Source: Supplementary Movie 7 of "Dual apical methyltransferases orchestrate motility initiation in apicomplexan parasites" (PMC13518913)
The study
The authors tag, deplete or mutate proteins at the apical end of T. gondii tachyzoites, including the methyltransferases PCKMT and AKMT, and test their roles in parasite motility, invasion and egress.

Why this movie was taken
It is a fluorescence recovery after photobleaching (FRAP) experiment, done to examine how apical proteins behave in live intracellular parasites. Four separate recordings in greyscale, each showing one tagged protein: AKMT-YFP (top left), GAC-YFP, the glideosome-associated connector (top right), MyoH-YFP, a conoid-associated myosin motor (bottom left), and IMC1-Halo, a structural protein used as the reference (bottom right). Orange arrows mark the bleached region. The methods describe one image per second, for 10 s before a 488 nm laser pulse aimed at the apical tip of a single parasite and 60 s after it. Widefield microscope. Printed clocks run from 00:00 to 01:09, read here as min:s. Scale bars are drawn but their length is not stated.

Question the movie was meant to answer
After bleaching, does fluorescence at the marked spot change over the following minute, and how do the four proteins compare?

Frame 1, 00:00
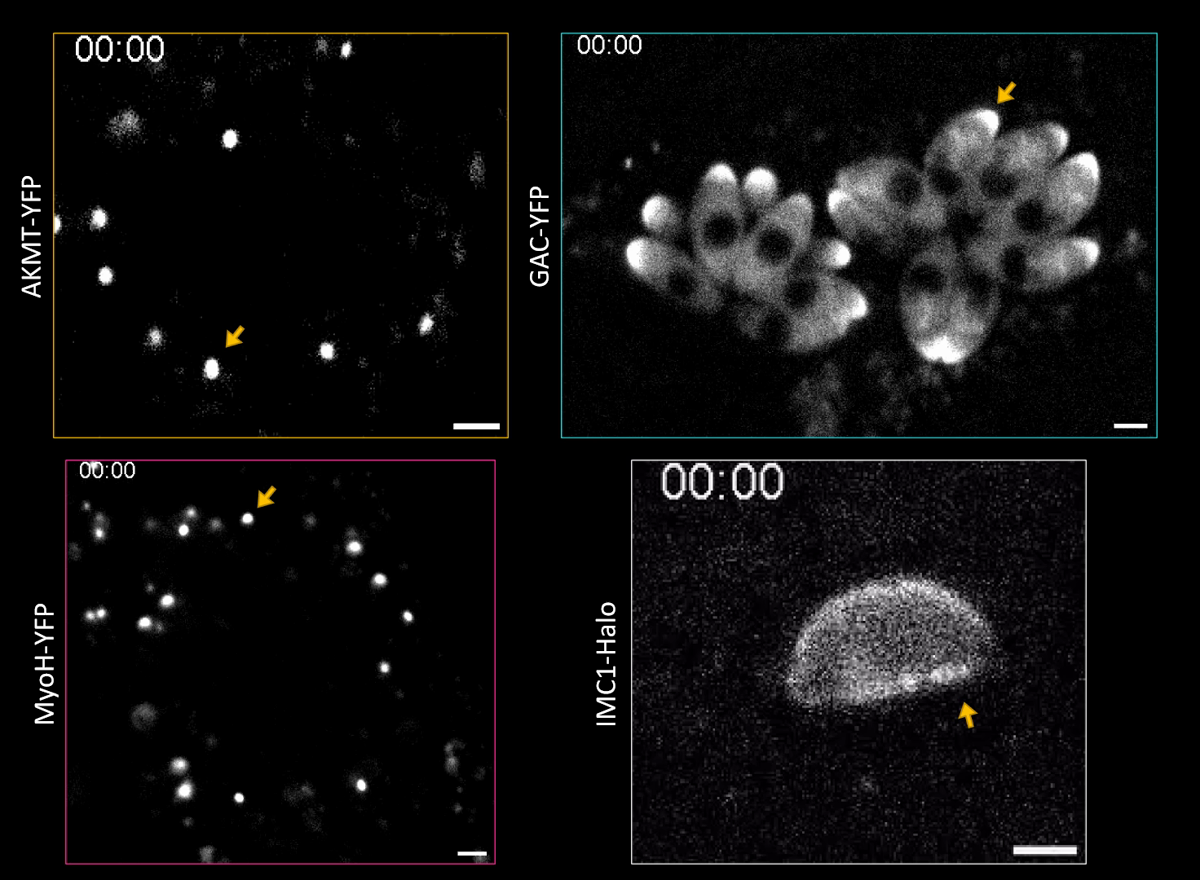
Toxoplasma tachyzoites are resting inside host cells, grouped in vacuoles with their apical ends mostly outward, and this is the pre-bleach baseline. The apical tip carries the conoid, a tubulin-based cone from which motility, invasion and egress start. From other work, MyoH is the motor that begins moving actin filaments there, GAC couples actin to surface adhesins, and AKMT is a lysine methyltransferase needed to activate motility, which leaves the tip when calcium rises. IMC1 belongs to the stable filament network beneath the inner membrane complex.

Before bleaching, AKMT and MyoH each sit in compact apical spots, arranged in rough rings as expected for tips facing outward, with little cell-body signal at this contrast. GAC forms an apical cap but also fills the cytoplasm, leaving a dark rounded area that is probably the nucleus, so it has a visible reserve. IMC1 traces the cortex, and its arrow points to one stretch near the end of the cell.

Bleaching will destroy fluorescence without removing protein, so any return must come from unbleached molecules moving in. Rapid return would mean exchange with a mobile pool; lasting darkness would mean stable anchoring, or too little unbleached protein left to supply it.

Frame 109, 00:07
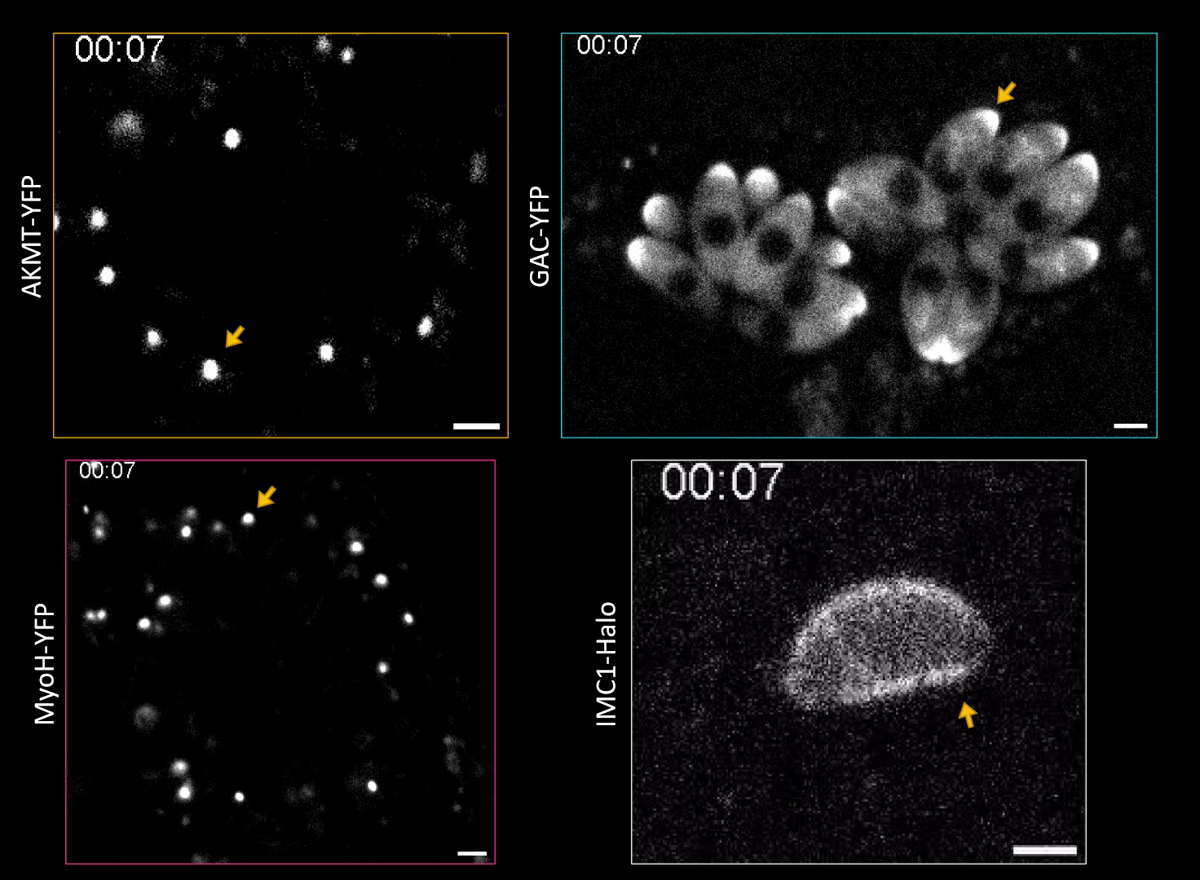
The parasites hold a steady baseline, and no bleach is visible in any of the four recordings up to 7 s. AKMT and MyoH remain concentrated at the marked tips, GAC keeps both its apical cap and its cytoplasmic pool, and IMC1 still outlines the cortex. Imaging alone therefore causes little obvious loss of signal, so a sudden drop at an arrow would be attributable to the laser pulse.

AKMT's steady apical signal gives no sign of the calcium-triggered departure described in other work, which fits parasites that have not begun egress. Constant brightness does not show that the molecules are fixed, however: arrivals and departures could balance, and only bleaching can reveal that.

One unmarked MyoH tip drifts gradually while its neighbours stay nearly in place, probably because that parasite or its apical end shifted slightly within the host cell. Such movement, or a change of focus, could later mimic loss or recovery.

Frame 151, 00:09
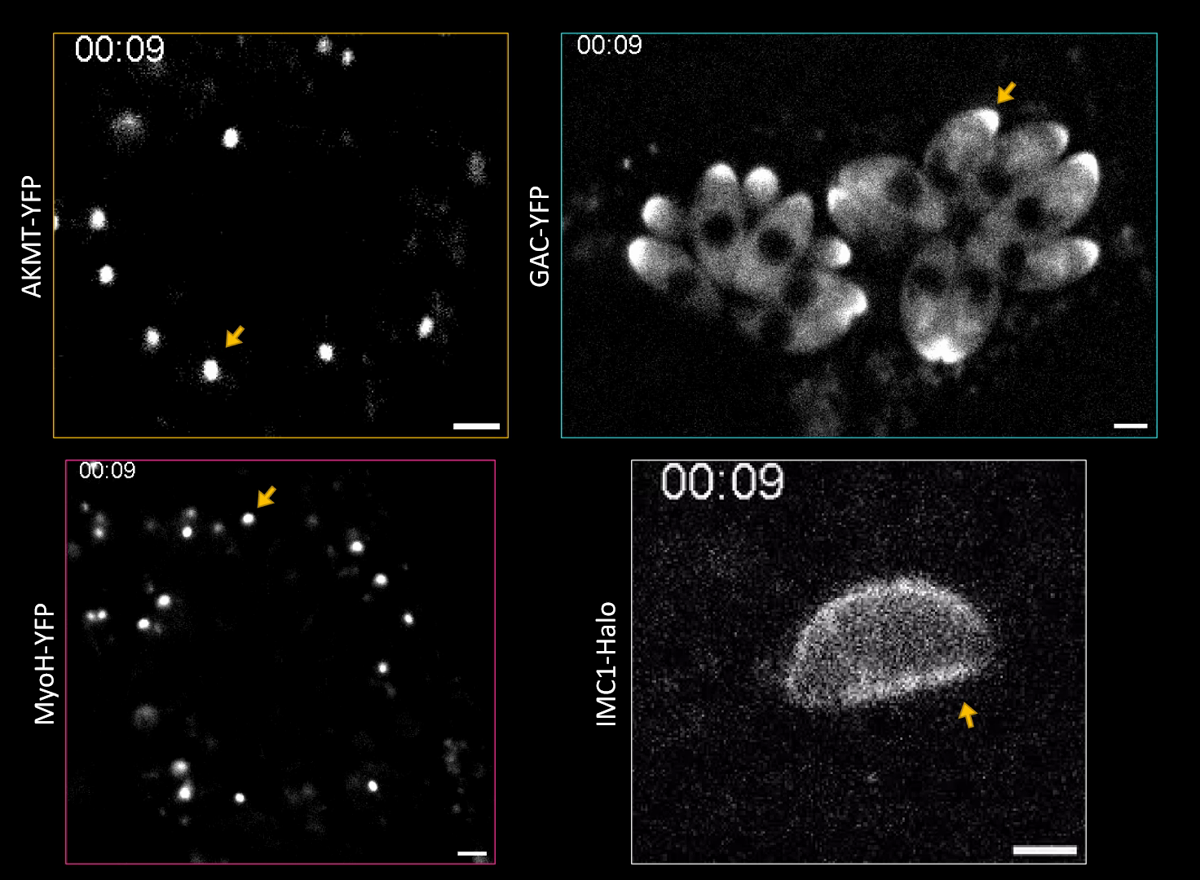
The parasites are still in their pre-bleach steady state. At 9 s all four proteins keep their distributions: AKMT and MyoH in compact apical spots, GAC in its caps and cytoplasm, and IMC1 along the cortex, including the stretch at the arrow. The graininess of the IMC1 outline varies from one second to the next without a lasting trend, so it reads as noise in a dim signal, not rearrangement of the network.

With the pulse due after about 10 s, this is effectively the reference level for each marked site. The unmarked tips in the same recordings matter too: if they stay bright after the pulse while the marked one dims, general photofading or a focus shift could not easily explain the loss. Nothing seen so far separates firmly anchored protein from protein that exchanges at equal rates in and out.

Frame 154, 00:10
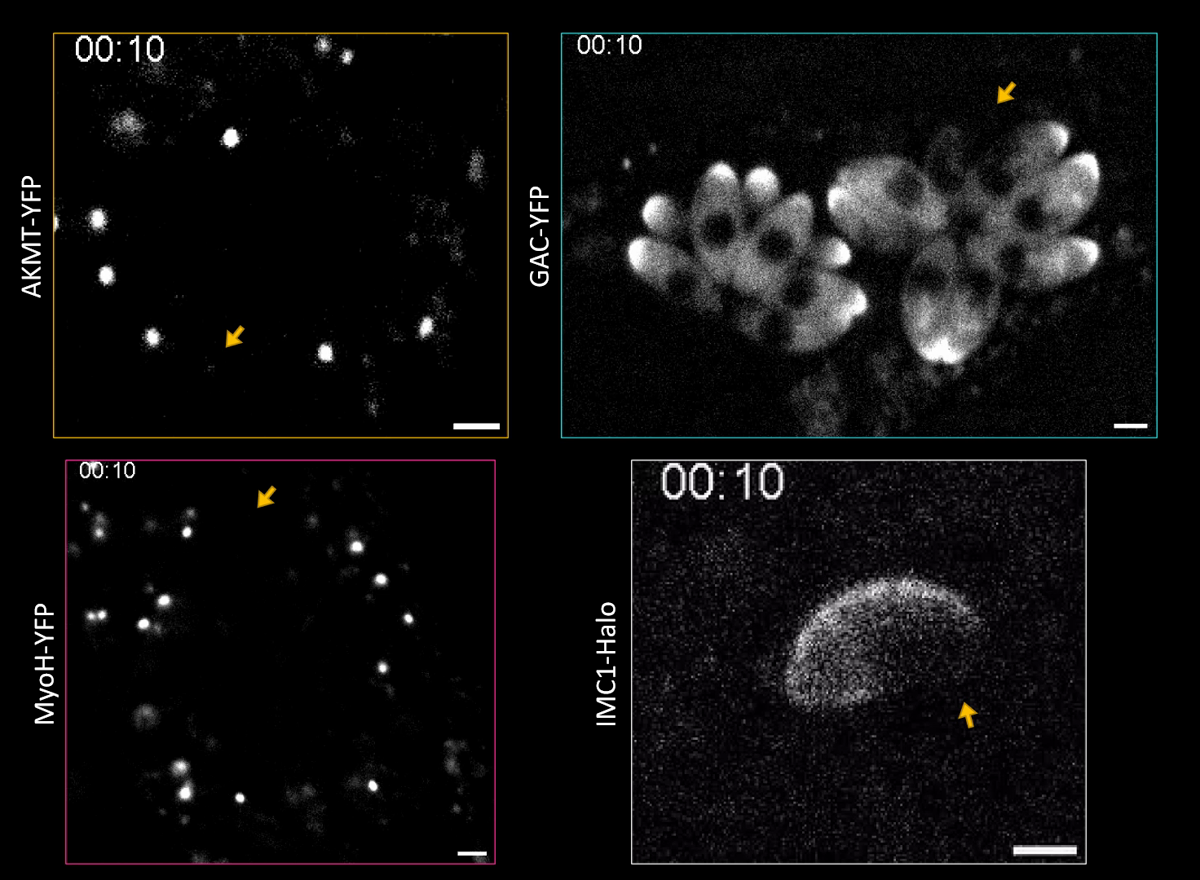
The laser pulse has destroyed the fluorophores at the marked sites: between 9 and 10 s the targeted AKMT and MyoH tips fall to background or almost so, while most other tips in the same recordings keep their brightness. That timing and confinement argue for bleaching over a focus shift or calcium-triggered AKMT release. The proteins themselves are presumably still in place.

The bleach reaches beyond the tips. The MyoH spot beside the target also disappears. The targeted parasite loses its GAC cap and most of its cytoplasmic signal. In its neighbour, the flank facing the target falls to about a third while the apical cap on the far side is still at full brightness, so the beam itself probably clipped that cell. The neighbour is thus a second, accidental test: if GAC is mobile, its cap should soon receive bleached molecules from the flank. In the target, little GAC remains fluorescent, so weak recovery would not prove tight anchoring.

IMC1 loses the cortex at the marked end and much of that side, down to about 15% of its earlier signal, along with nearby interior signal, while the opposite cortex survives as a source if subunits can exchange.

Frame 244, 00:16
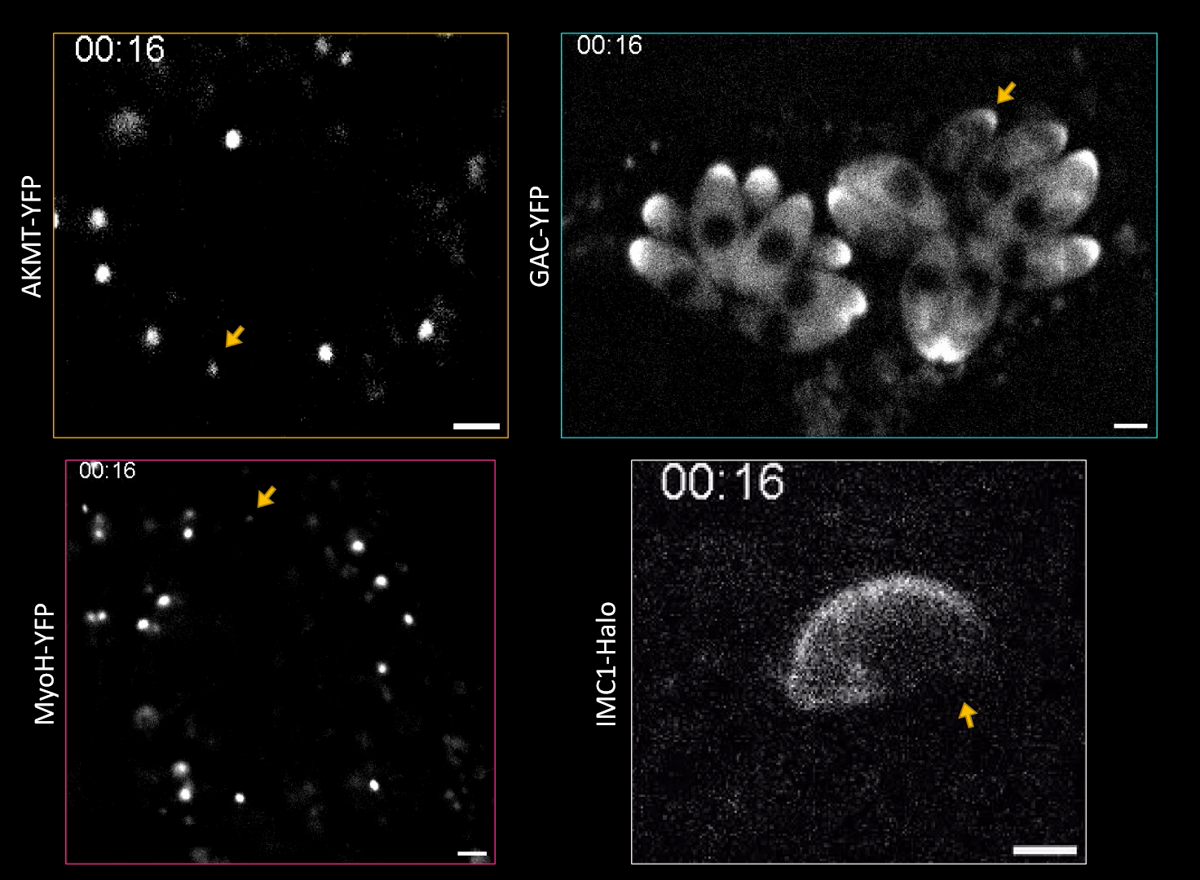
GAC is already being resupplied to the bleached apex. Its cap regains about 30% of its displayed pre-bleach signal by 11 s and nearly half by 12 s, then gains little to 16 s, while the parasite body climbs to about a third. The unbleached basal end is the likeliest source, because exchange of soluble protein between sister parasites took about a minute in other work (PMC6372287). The neighbour supports fast exchange independently: within a second its clipped flank refills and its unbleached cap loses about a quarter of its signal. Bleached and fluorescent GAC therefore mix through that cell and swap at the cap, which also makes recovery of the YFP itself an insufficient explanation.

AKMT returns more slowly, from a barely detectable trace to about a fifth of its displayed signal by 16 s. Fresh molecules presumably bind there from a pool too dilute to see, so part of AKMT exchanges without evident egress.

MyoH is dark at 10 s, but a tiny speck then grows second by second to roughly 7% by 16 s. That steady rise is more than noise and suggests the motor has begun to exchange too. IMC1's marked cortex stays dark despite the surviving opposite side, consistent with little movement through the network over six seconds.

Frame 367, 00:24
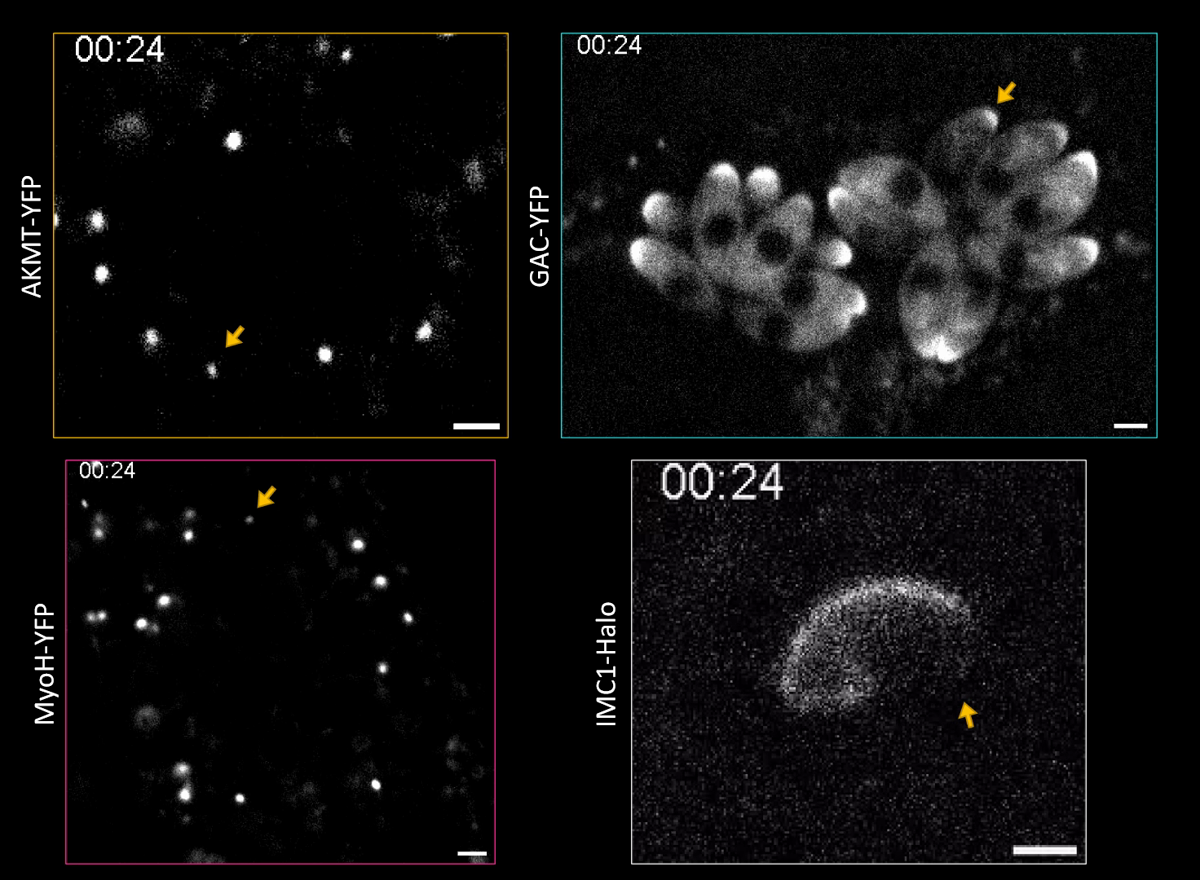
MyoH is clearly coming back to the bleached tip. From 16 to 24 s its spot more than doubles, from about 7% to nearly 20% of its displayed pre-bleach signal, and sharpens into a compact point. Unbleached MyoH tips brighten nowhere, so refocusing is an unlikely cause. A tail-anchored motor can evidently be replaced in part within seconds, probably from a cytoplasmic pool too dilute to see, although other work finds much MyoH tightly bound to the cytoskeleton (PMC4711953). Some YFP could also recover from a temporary dark state without any protein moving.

The AKMT tip gains molecules over the same interval, from about a fifth to 30%, while its unbleached neighbours hold or fade slightly. It leads MyoH in time more than in amount, which suggests slower turnover or a smaller supply for the motor.

GAC retains its restored cap with little further gain, so its fast phase came before 16 s. The parasite's cytoplasm is still dim, so a depleted supply may limit the cap.

IMC1 remains dark at the marked cortex, with no advance from the surviving side, as expected of a stable network. That parasite has begun a slow slide away from the arrow, so the end of the surviving arc is now the better reference.

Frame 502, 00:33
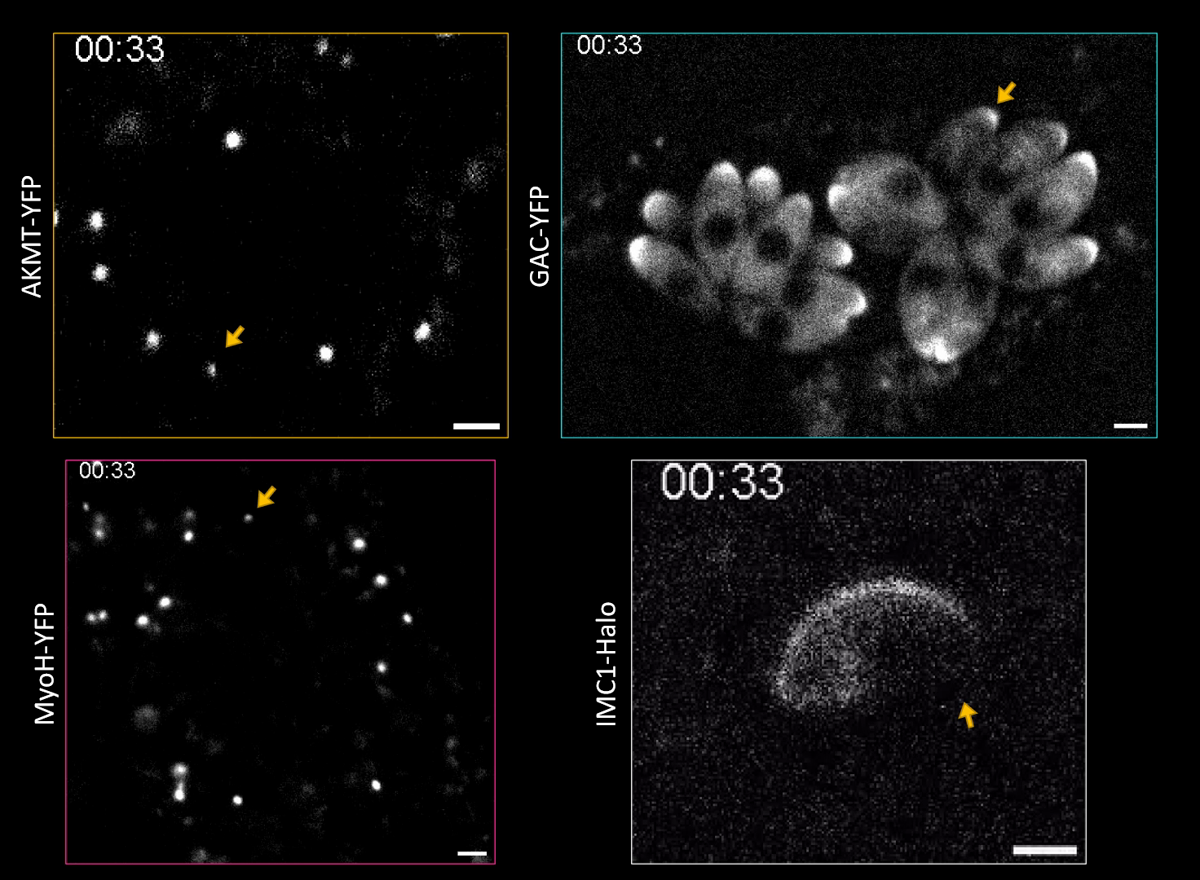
Recovery is levelling off, leaving the bleached tips near a new steady state. MyoH completes most of its climb, reaching about a quarter of its displayed pre-bleach signal by 28 to 33 s, so its plateau now lies close to AKMT's, which flickers around 30%. The motor therefore differs from AKMT mainly in returning more slowly: single-exponential fits give half-times near 7 s for MyoH and 4 s for AKMT, and faint early signal cut off by the display could exaggerate even that difference.

Plateaus below the neighbouring tips need not mean that the remaining protein is locked in place. If most of the parasite's AKMT or MyoH sat at the apex, the pulse destroyed most of the fluorescent supply, and exchange would now mainly swap bleached molecules for bleached ones. The same limit probably applies to GAC, whose cap holds at about half its earlier signal while the cytoplasm behind it gains slightly but stays dim.

IMC1's marked cortex stays dark, and the surviving arc does not advance into it as the parasite slides slowly onward. Lateral movement through this network remains undetectable 23 s after the pulse, although its dim signal could hide slight exchange.

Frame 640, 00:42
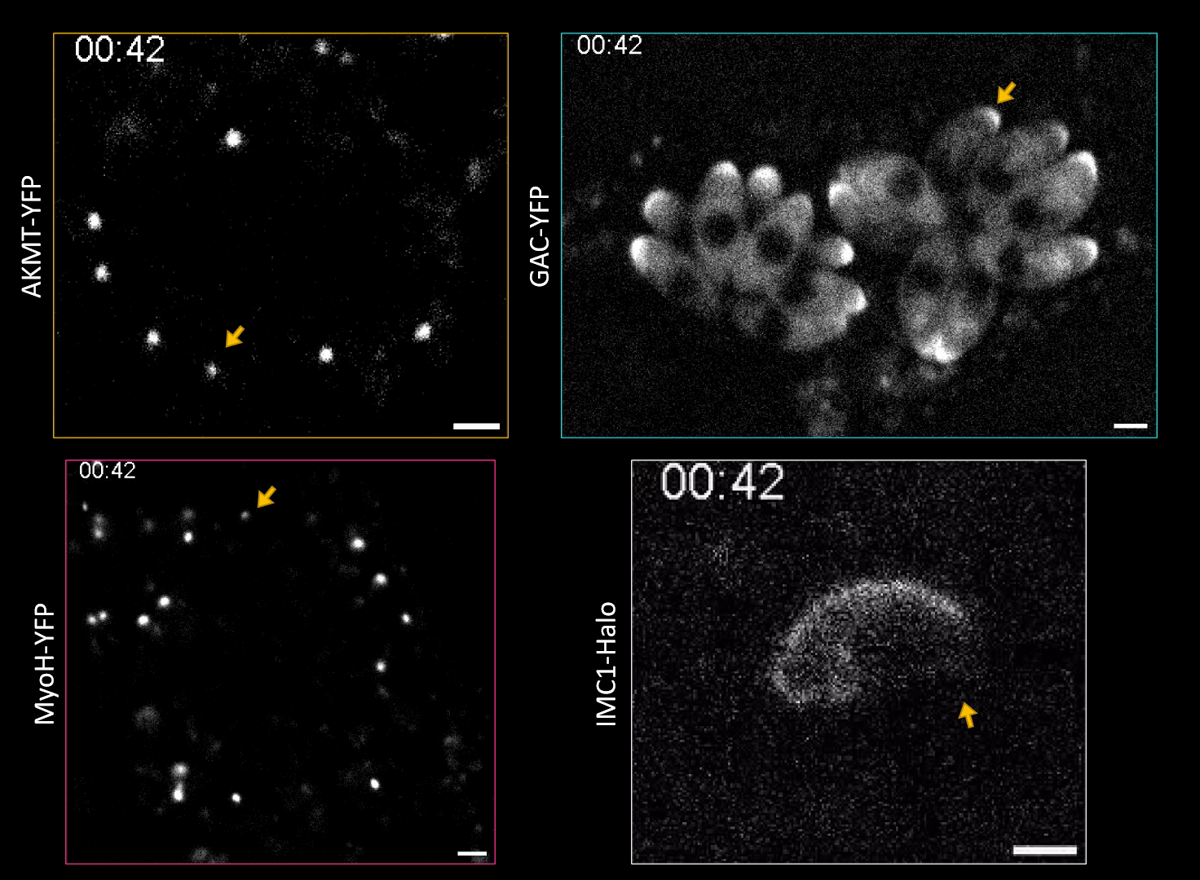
The bleached tips stay at their new levels, now 32 s after the pulse. AKMT holds near 30% of its displayed pre-bleach signal and MyoH near 25%, with no net gain beyond flicker. The unbleached tips are not steady, however: several AKMT tips have lost a quarter or more of their starting signal and most MyoH tips around 15%, as expected from fading under repeated imaging, with some focus drift. Bleached tips that hold level while their neighbours fade are probably still receiving a few fluorescent molecules, enough to offset that loss, so the plateau may hide slow exchange.

GAC's cap likewise holds at about half its earlier signal above a still-dim cytoplasm, so apical binding sites keep concentrating what little fluorescent GAC the parasite has.

IMC1's surviving cortex is fading as well, to about 60% of its starting signal, and the parasite keeps sliding slowly toward its unbleached end. A loop at that end stands out clearly, probably helped by slight tilt or focus change and by the loss of signal around it. Faint haze near the bleached end forms no continuous cortical line, and the bleached side gains nothing, so the network still shows no detectable subunit movement into the gap.

